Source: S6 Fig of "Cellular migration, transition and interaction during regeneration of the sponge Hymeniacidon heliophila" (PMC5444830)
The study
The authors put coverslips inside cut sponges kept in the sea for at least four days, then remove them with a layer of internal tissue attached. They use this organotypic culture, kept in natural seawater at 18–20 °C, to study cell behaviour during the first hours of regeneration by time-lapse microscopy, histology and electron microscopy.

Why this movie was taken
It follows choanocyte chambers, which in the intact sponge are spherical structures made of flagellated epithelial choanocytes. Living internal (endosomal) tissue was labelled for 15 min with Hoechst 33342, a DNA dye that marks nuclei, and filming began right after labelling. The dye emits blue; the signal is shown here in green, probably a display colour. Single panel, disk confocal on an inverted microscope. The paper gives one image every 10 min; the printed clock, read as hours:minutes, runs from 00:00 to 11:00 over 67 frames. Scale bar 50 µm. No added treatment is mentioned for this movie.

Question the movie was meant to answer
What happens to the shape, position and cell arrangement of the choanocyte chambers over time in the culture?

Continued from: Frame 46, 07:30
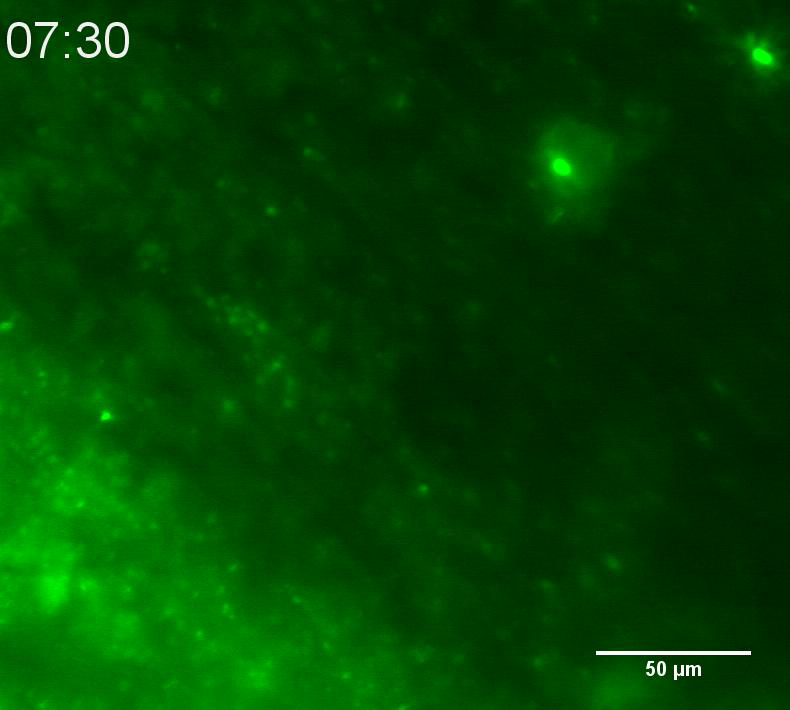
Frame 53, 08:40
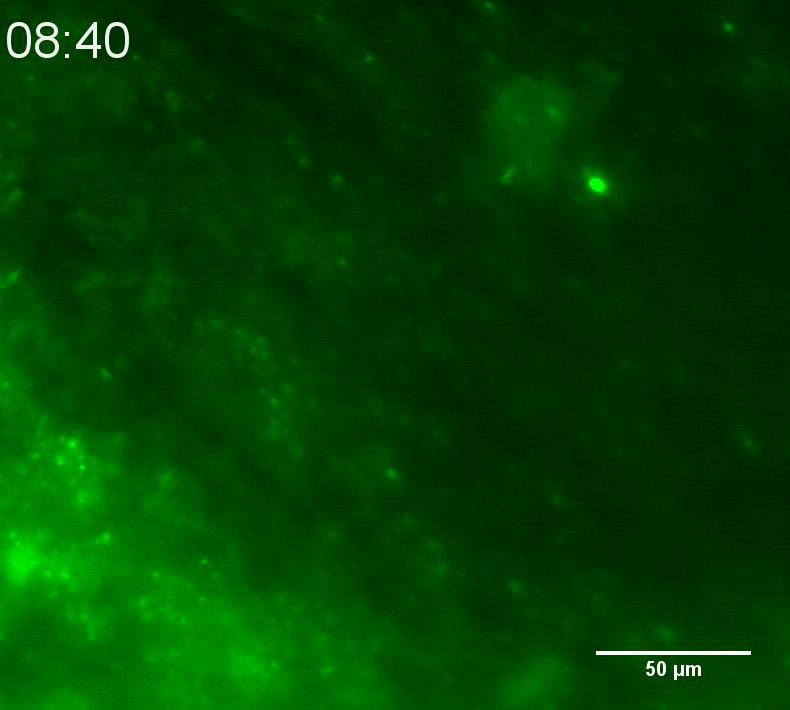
The choanocytes travel as two neighbouring clusters in one curved line, with no clear scatter of single cells. The line is about 40–47 µm long. Its two parts are separated by a thin gap at 07:40, bridged by nuclei around 08:20, and apart again at 08:30–08:40, so they may be linked chambers or one wall cut at changing levels. Both parts move some 9–11 µm, mostly after 08:00 and mainly along the tissue margin. The deep bright patch moves about 13–15 µm on a different course, which weakens the shared relaxation I suggested at 07:30; the tissue is probably shearing unevenly, pulling on the clusters.

In the dense tissue, a diffuse area resolves by 08:30–08:40 into a spotted group roughly 20 µm across. This may be another chamber entering focus, so it does not show new assembly.

The bright cell at the dense tissue's edge covers about 50 µm by 08:30 on a nearly straight path, elongated along it, as a polarised crawling mesohyl cell would be. The brightest sparse-zone cell emerges from its overlap with the smooth body by 07:50 and they separate, which argues against engulfment.

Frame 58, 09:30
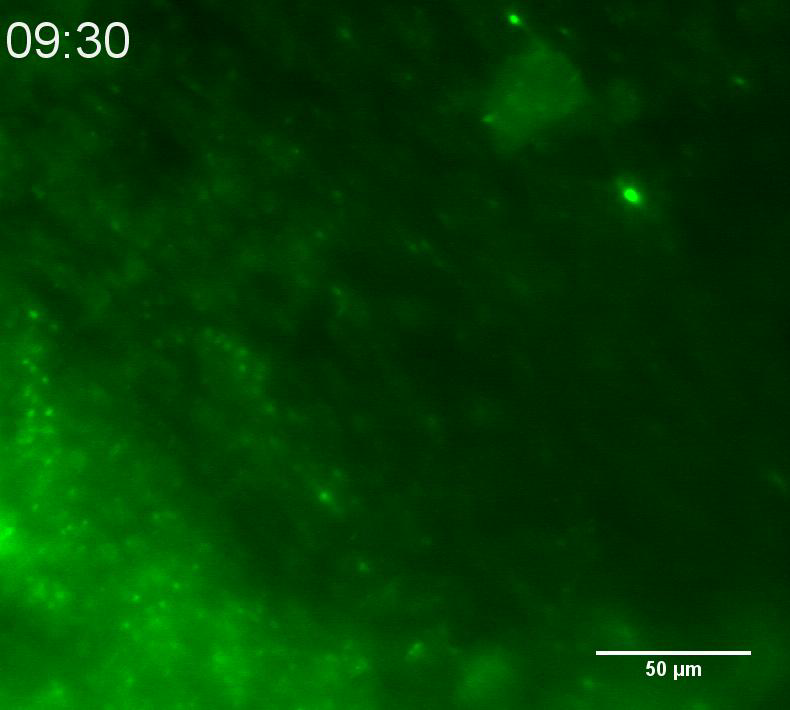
The original chamber's choanocytes stay clustered while the trailing group is lost from view, and another group nearby is pulled out. At 08:50 the nuclei still form a line about 45 µm long. By 09:00–09:20 a compact cluster about 20 µm wide remains, and it sits where the line's near end already lay. The trailing nuclei become sparse by 09:00 and fade abruptly by 09:10; they are not drawn into the cluster. Such a sudden loss suggests they left the focal plane, though some could have dispersed. The apparent gathering is therefore mostly loss of one part. By 09:30 the cluster opens into an arc about 30 µm long. The chamber shifts only about 5 µm.

The spotted group in the dense tissue travels some 20 µm along the tissue edge. After 09:10 it stretches from about 20 µm across into a 30–35 µm chain. The deep bright patch moves about 11 µm the same way, so uneven tissue movement probably carries and stretches the group. Its cohesion over most of the interval supports a chamber, now deforming as the first did.

A bright cell below the first chamber moves steadily about 22 µm toward the dense tissue, probably as a crawling mesohyl cell.

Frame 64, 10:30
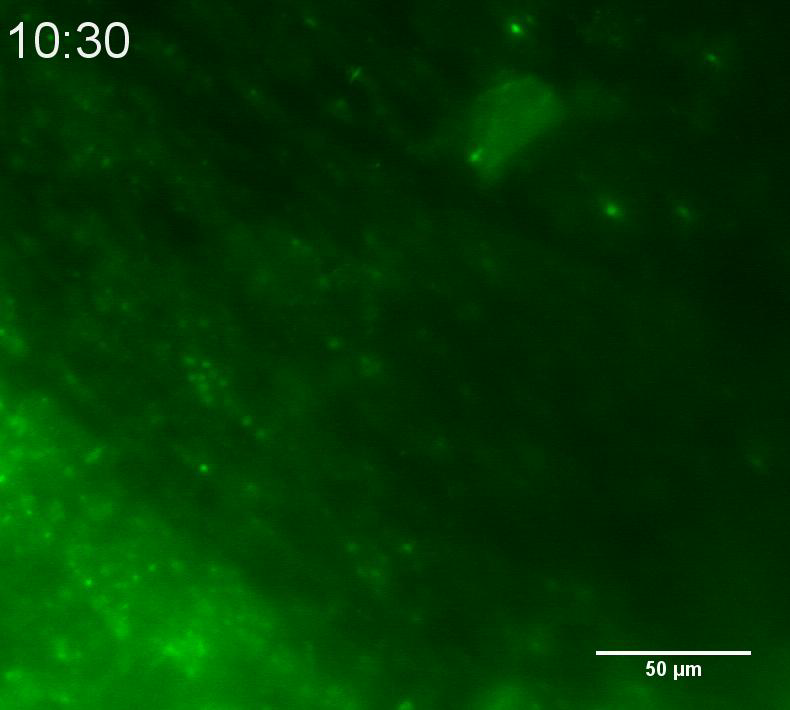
The choanocytes bunch toward one end of their chain, but the group as a whole does not shorten. Until 10:10 it is a drawn-out band about 35 µm long. By 10:20 most of its nuclei form an evenly dotted cluster about 17 µm across, with two nuclei in line beyond it, and from the cluster's far end to the outer nucleus still spans about 35 µm. The pair continues the line of nuclei seen earlier and shifts with the cluster through 10:30, so they are probably lagging choanocytes of the same chain; mesohyl cells sharing the movement would look the same. The gap may come from cells moving toward the cluster or from nuclei dropping out of focus between them.

The chamber slips about 11–14 µm back toward the dense tissue, whose nuclei shift about 16 µm and whose margin recedes. The brightest sparse-zone cell moves about 8 µm in a similar direction, so broad, uneven tissue retraction or drift probably carries the chamber. The second, chain-like group leaves view by 10:00, so its fate is unknown.

The bright cell below the chamber heads away until 09:50, then, if matched correctly, doubles back about 50 µm in 20 minutes and nearly stops. Such a reversal favours active crawling.

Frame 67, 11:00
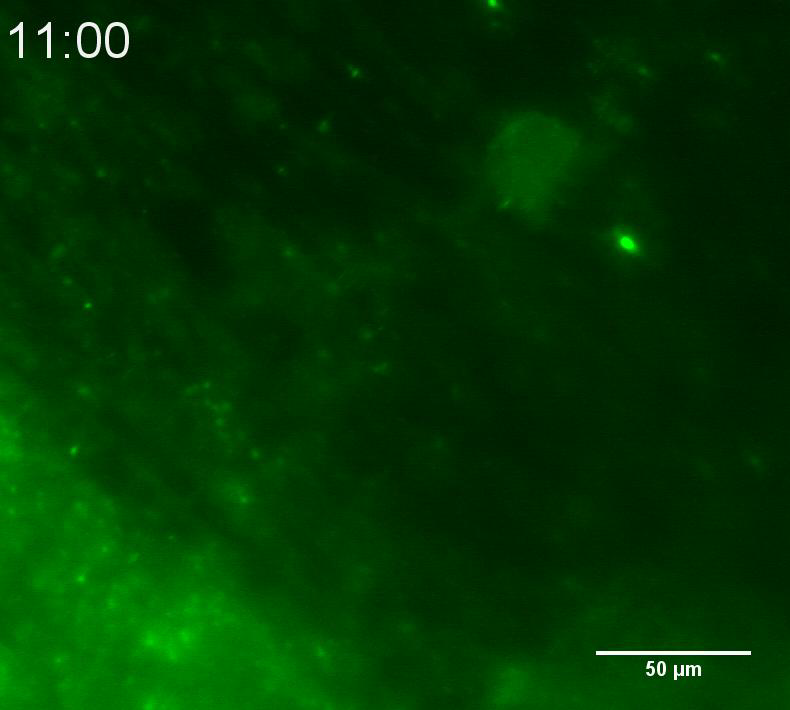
The choanocytes finish the movie still grouped, but the chamber gives up its compact shape again. Its evenly dotted cluster opens after 10:40 into a curved, looser row about 25–30 µm long, with one tail nucleus still in line. The other is no longer distinct, so detachment is not established; a changed section could also thin the row.

The chamber moves about 11 µm, mostly from 10:40 to 10:50. The brightest sparse-zone cell and the smooth body shift 12–18 µm in a similar direction, but several small nuclei hold still and the deep tissue moves about 6 µm another way. This argues against stage drift and supports unevenly shearing tissue. A cell at the field edge moves about 11 µm against this shift, probably crawling.

Over 11 hours this chamber loses its rounded shape, is drawn out, meets a second group of nuclei and comes apart from it in view, and ends as a loose row of about ten resolved nuclei. The compact clusters along the way do not show it closing again as a ball. Its core stays cohesive, but loss of some choanocytes cannot be excluded. Whether its cells keep an epithelial wall cannot be told from nuclei alone.

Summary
In the intact sponge, choanocytes form hollow balls that pump and filter water, embedded in a mesohyl crossed by motile cells. Hoechst shows only nuclei here, so a chamber appears as a grouping of dots. At 00:00 one chamber is a rounded, evenly spaced group, about 30 µm wide once fully in view. It moves some 55 µm by 02:00, and by 02:50 it has been drawn out to about 35 by 15 µm. It almost stops near 04:00, then moves along the tissue margin and closes on a looser cluster, probably a second chamber: their centres lie about 66 µm apart at 00:10, 30 µm at 05:40 and 20 µm at 06:10. By 06:30 they form one body about 45 µm long, which shows as two clusters again from 07:30. The far cluster fades by 09:10, and the remaining group ends as a loose row 25–30 µm long. The dense tissue moves roughly 30 µm outward in the first hours and some 40 µm back by the end, while faint nuclei near the chamber travel much as it does. Deforming mesohyl therefore probably carries and pulls it, perhaps helped by choanocyte movement. Single bright cells, probably mesohyl cells, cross the tissue much faster, on paths of their own.

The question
Partly answered. The chamber loses its rounded shape (00:00 and 02:00 against 04:00 and 07:30), and its choanocytes rearrange from an even ball into bands, rows and arcs. It also comes to lie against another nuclear group (06:30). It travels, ending roughly 115 µm from its start by 11:00, with little net spread outward after about 03:00. The compact clusters at 09:00–09:20 and 10:20 are not a return to a ball: the first appears as the far part drops from view, the second while the whole chain still spans about 35 µm. Most choanocytes seem to stay grouped, but fewer nuclei are resolved at the end, so gradual loss is possible. Nuclei in one optical plane cannot show whether the wall, lumen or collars persist, whether the two groups fuse, or whether the chamber moves actively. Only one chamber was followed throughout; another probable one stretched by 09:30 before leaving view.

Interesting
Two nuclear groups draw together over hours and become one body by 06:30. This could be fusion of choanocyte chambers, or two chambers pushed side by side by the same tissue flow. I am fairly sure that they meet in this plane and unsure whether they fuse, since they later look separate. Membrane and actin labels in z-stacks, with the two chambers labelled differently, would test it.

About 25–30 nuclei are resolved in the chamber in the first half hour and only about 7–10 at 11:00. Choanocytes may leave or transdifferentiate: in the sponge Halisarca, choanocytes near a wound lose contact with their neighbours and migrate into the mesohyl [PMC4556153]. But the dense tissue's bright nuclei also become fewer, so dimming or a changed section could explain much of it. My confidence is low. Counting nuclei through whole chambers, with a choanocyte lineage label and a death marker, would separate these.

Single cells hold nearly straight courses at 2–3 µm/min (03:20–04:50), and one apparently doubles back before 10:30. This suggests active migration, perhaps guided by matrix or cues from the cut. I am fairly confident of migration, less so of guidance or cell type. Imaging collagen alongside archaeocyte markers, with shorter intervals, would test it.

